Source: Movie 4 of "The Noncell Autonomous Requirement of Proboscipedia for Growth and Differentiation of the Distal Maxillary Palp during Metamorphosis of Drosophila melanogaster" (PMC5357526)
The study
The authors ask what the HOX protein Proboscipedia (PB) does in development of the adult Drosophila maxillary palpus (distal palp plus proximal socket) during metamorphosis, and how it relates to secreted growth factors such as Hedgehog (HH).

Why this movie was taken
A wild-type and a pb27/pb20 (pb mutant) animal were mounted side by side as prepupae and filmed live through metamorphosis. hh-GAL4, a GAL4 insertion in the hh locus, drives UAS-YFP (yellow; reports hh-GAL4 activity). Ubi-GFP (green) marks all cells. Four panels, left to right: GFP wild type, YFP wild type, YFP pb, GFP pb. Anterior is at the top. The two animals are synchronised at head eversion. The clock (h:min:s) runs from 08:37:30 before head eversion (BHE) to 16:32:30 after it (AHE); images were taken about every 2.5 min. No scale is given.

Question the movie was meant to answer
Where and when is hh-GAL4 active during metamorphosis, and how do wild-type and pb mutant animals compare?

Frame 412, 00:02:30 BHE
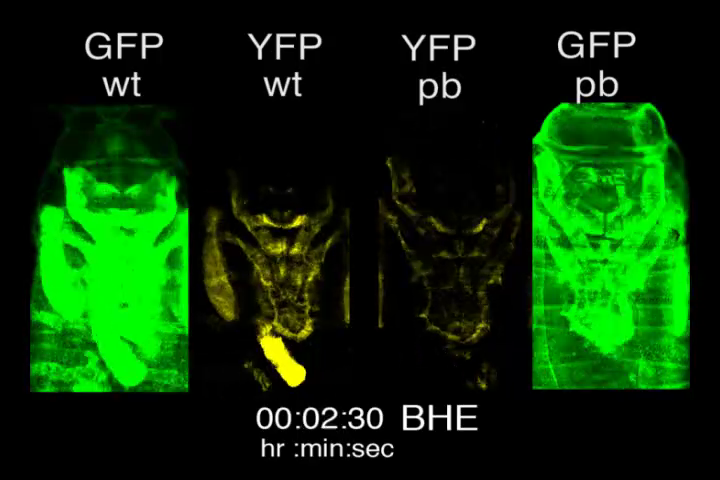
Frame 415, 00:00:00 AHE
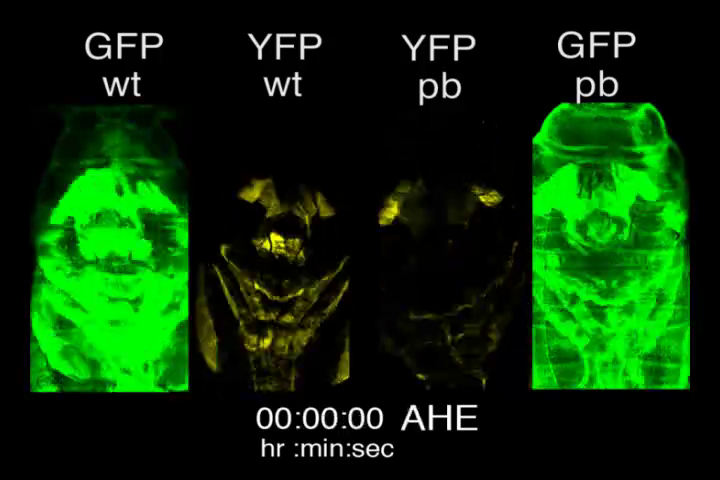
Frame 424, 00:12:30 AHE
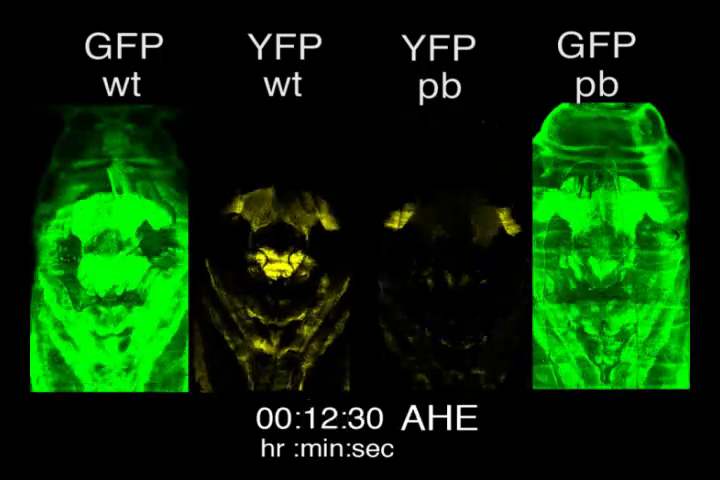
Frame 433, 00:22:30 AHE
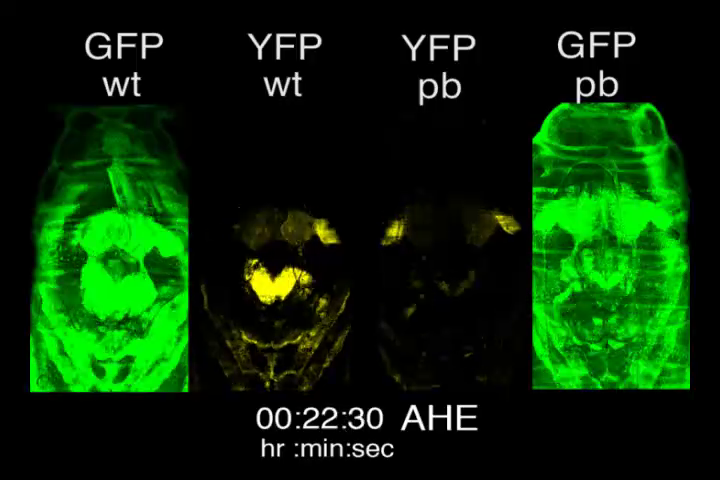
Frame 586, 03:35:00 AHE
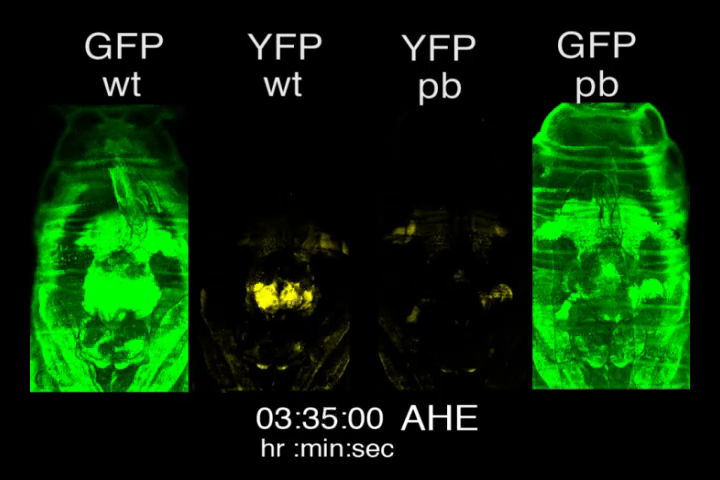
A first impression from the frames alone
Larval salivary glands may be dragged into the new head, possibly pulled by their duct as the larval mouthparts are expelled. Seen: the strongly labelled wild-type gland leaves its place behind the thorax at eversion. Within about 20 min a YFP V at gland-like brightness has gathered at the mouthparts. Over the same minutes a rigid, double-edged rod becomes visible in Ubi-GFP ahead of the head, and it then barely moves to the end of the movie. The small transverse head YFP patch seen before eversion is much dimmer than the V. Known: the larval cephalopharyngeal skeleton is shed around head eversion, the salivary duct opens into the larval mouth region, and the gland dies after eversion. Inference: the rod is shed larval mouthpart cuticle, and the gland was pulled by its duct or pushed by pressure. The V would then not report proboscis hh, and the largest wild-type versus pb difference would not bear on PB and HH.

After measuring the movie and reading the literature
Dying larval salivary glands probably end up in head
In all three filmed fly pupae whose larval salivary glands glow brightly, a bright mass leaves or shifts from behind the thorax and appears over the forming mouthparts after the head pops out, most likely the glands themselves, but how they move was not tested.

What could not be tested comes first: there is no gland-specific marker, no hh RNA, no duct marker and no frame inside the 2.5 min of eversion. Identity of the tissue and cause of its movement are therefore inferred.

During fly metamorphosis the head pops out in minutes while doomed larval organs are still present. In this film the larval salivary gland is the brightest hh-GAL4 tissue in the wild-type animal. The observation holds: the gland region falls from 1039 saturated pixels to 11 in one step, and the mouthpart patch grows from 112 to 1287 over 42 min. A rod is visible from time zero and fixed from 12.5 min on.

In 3 of 3 animals with bright glands (this wild type and Movies 1 and 2), a bright mass lies behind the thorax before eversion and at the mouthparts afterwards. In 2 of 2 wg-GAL4 animals, with glands largely unlabelled, none appears. The V and the Movie 1 lobes are lost at similar times, about 3.5 to 6 h after eversion, fitting gland death. I put the gland reading at 85%.

Several results go the other way. The V is not gland-bright at time zero. The pb gland is dim, about 20-37% of wild type, yet the pb head signal is only about 10%, with no V. A gland-like streak in Movie 3 yields no head mass. Movie 1 brightness dips before eversion, so depth changes contribute.

Pulling by the duct is not supported. Once seen, the V moves backward while it brightens and the rod stays fixed. Eversion is known to be driven by waves that push hemolymph forward, a likelier but equally untested cause. The duct opens on the pharynx floor, so traction within the unsampled step remains possible. That the rod is shed mouthpart cuticle is inferred.

The source paper already says that dying glands hide the mouthparts for hours after eversion in pb-GAL4 films, and Figure 2F-J shows it. It reports weak hh-GAL4 in the pb gland. It compares genotypes at 16 h, after the V has gone, so its palp conclusion is not undermined. What is left is a caution for this one pair of animals: in the first 5 h, the large wild-type versus mutant difference probably reflects mostly gland rather than mouthpart hh. Figures 4 and 7 were not opened as images.

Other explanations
1. Gland pulled by its duct as larval mouthparts are expelled, about 12%. For: the duct opens on the pharynx floor; the rod is first seen in the same interval. Against: after frame 415 the V moves away from the rod's position (y 243 to 295) and the rod is fixed from frame 424; no duct is seen. Traction inside the unsampled 2.5 min is not excluded.
2. V is genuine hh-GAL4 in labial or clypeolabral epithelium, about 10%. For: a patch exists at time zero at non-gland brightness and grows gradually; scattered imaginal signal persists to 16 h; the pb head signal is lower than its gland dimness predicts. Against: no pre-eversion head structure of that brightness, 20 min is short for new reporter, and loss follows the gland's schedule.
3. Gland left the field backward or sank out of focus, and the V is something else, about 5% (partly overlaps rival 2). Against: the forward shift of the mass in Movie 1.
4. Display artefact or splice, under 2%. Saturation hides true levels, but relocation is seen in three animals, and the paper describes two imaging set-ups. Later brightening may partly be the gland approaching the imaged surface.

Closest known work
PMC5357526 (source, opened): nearest result. Same masking of mouthparts by dying glands, for pb-GAL4. Left as new: only the inference that the same holds in the hh-GAL4 movie, and a caution on reading its first 5 h.
PMC5345709 (opened passages): salivary gland loss followed in intact GFP pupae, complete by 21-23 h APF at room temperature; same fate, entry into the head not described in the passages read.
PMC8331185 (opened passages): eversion driven by posterior-to-anterior compression pushing hemolymph forward; its Figure 8D legend marks mouth hooks before and after. Supports a push, not about glands in the passages read.
PMC8342421 (opened passages): the paired glands share a duct opening only to the pharynx floor; gland-derived GFP is released around the forming head. Supports duct anatomy; gland displacement not described in the passages read.
PMC8580299 and PMC3854539 (search results only, not opened): mouthpart genetics.

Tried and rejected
Withdrawn from my first version: that Movie 1 glands edge forward 7 min before eversion. It was judged by eye; the measured upper edge goes 179, 192, 186 and the median y 220, 230, 239 over frames 577-585, which is not forward, and saturated area falls from 4650 to 1451 before rising to 4756 after eversion, so depth or focus also changes. Also narrowed: that dim pb glands explain the missing V.
Whole-panel counts below y 395 included clock text, replaced in a check. A first rod script failed on a missing frame; a first rod template followed the head edge, replaced in a check. GFP-YFP correlation was uninformative: saturation, and the offset search hit its limit. Movie 2 counts mix gland with palp signal (1813 px at 20 min, 344 at about 5 h, then rising), so they do not test decay cleanly. Searches for glands entering the head or pulled by the duct found no direct report; the index is limited.

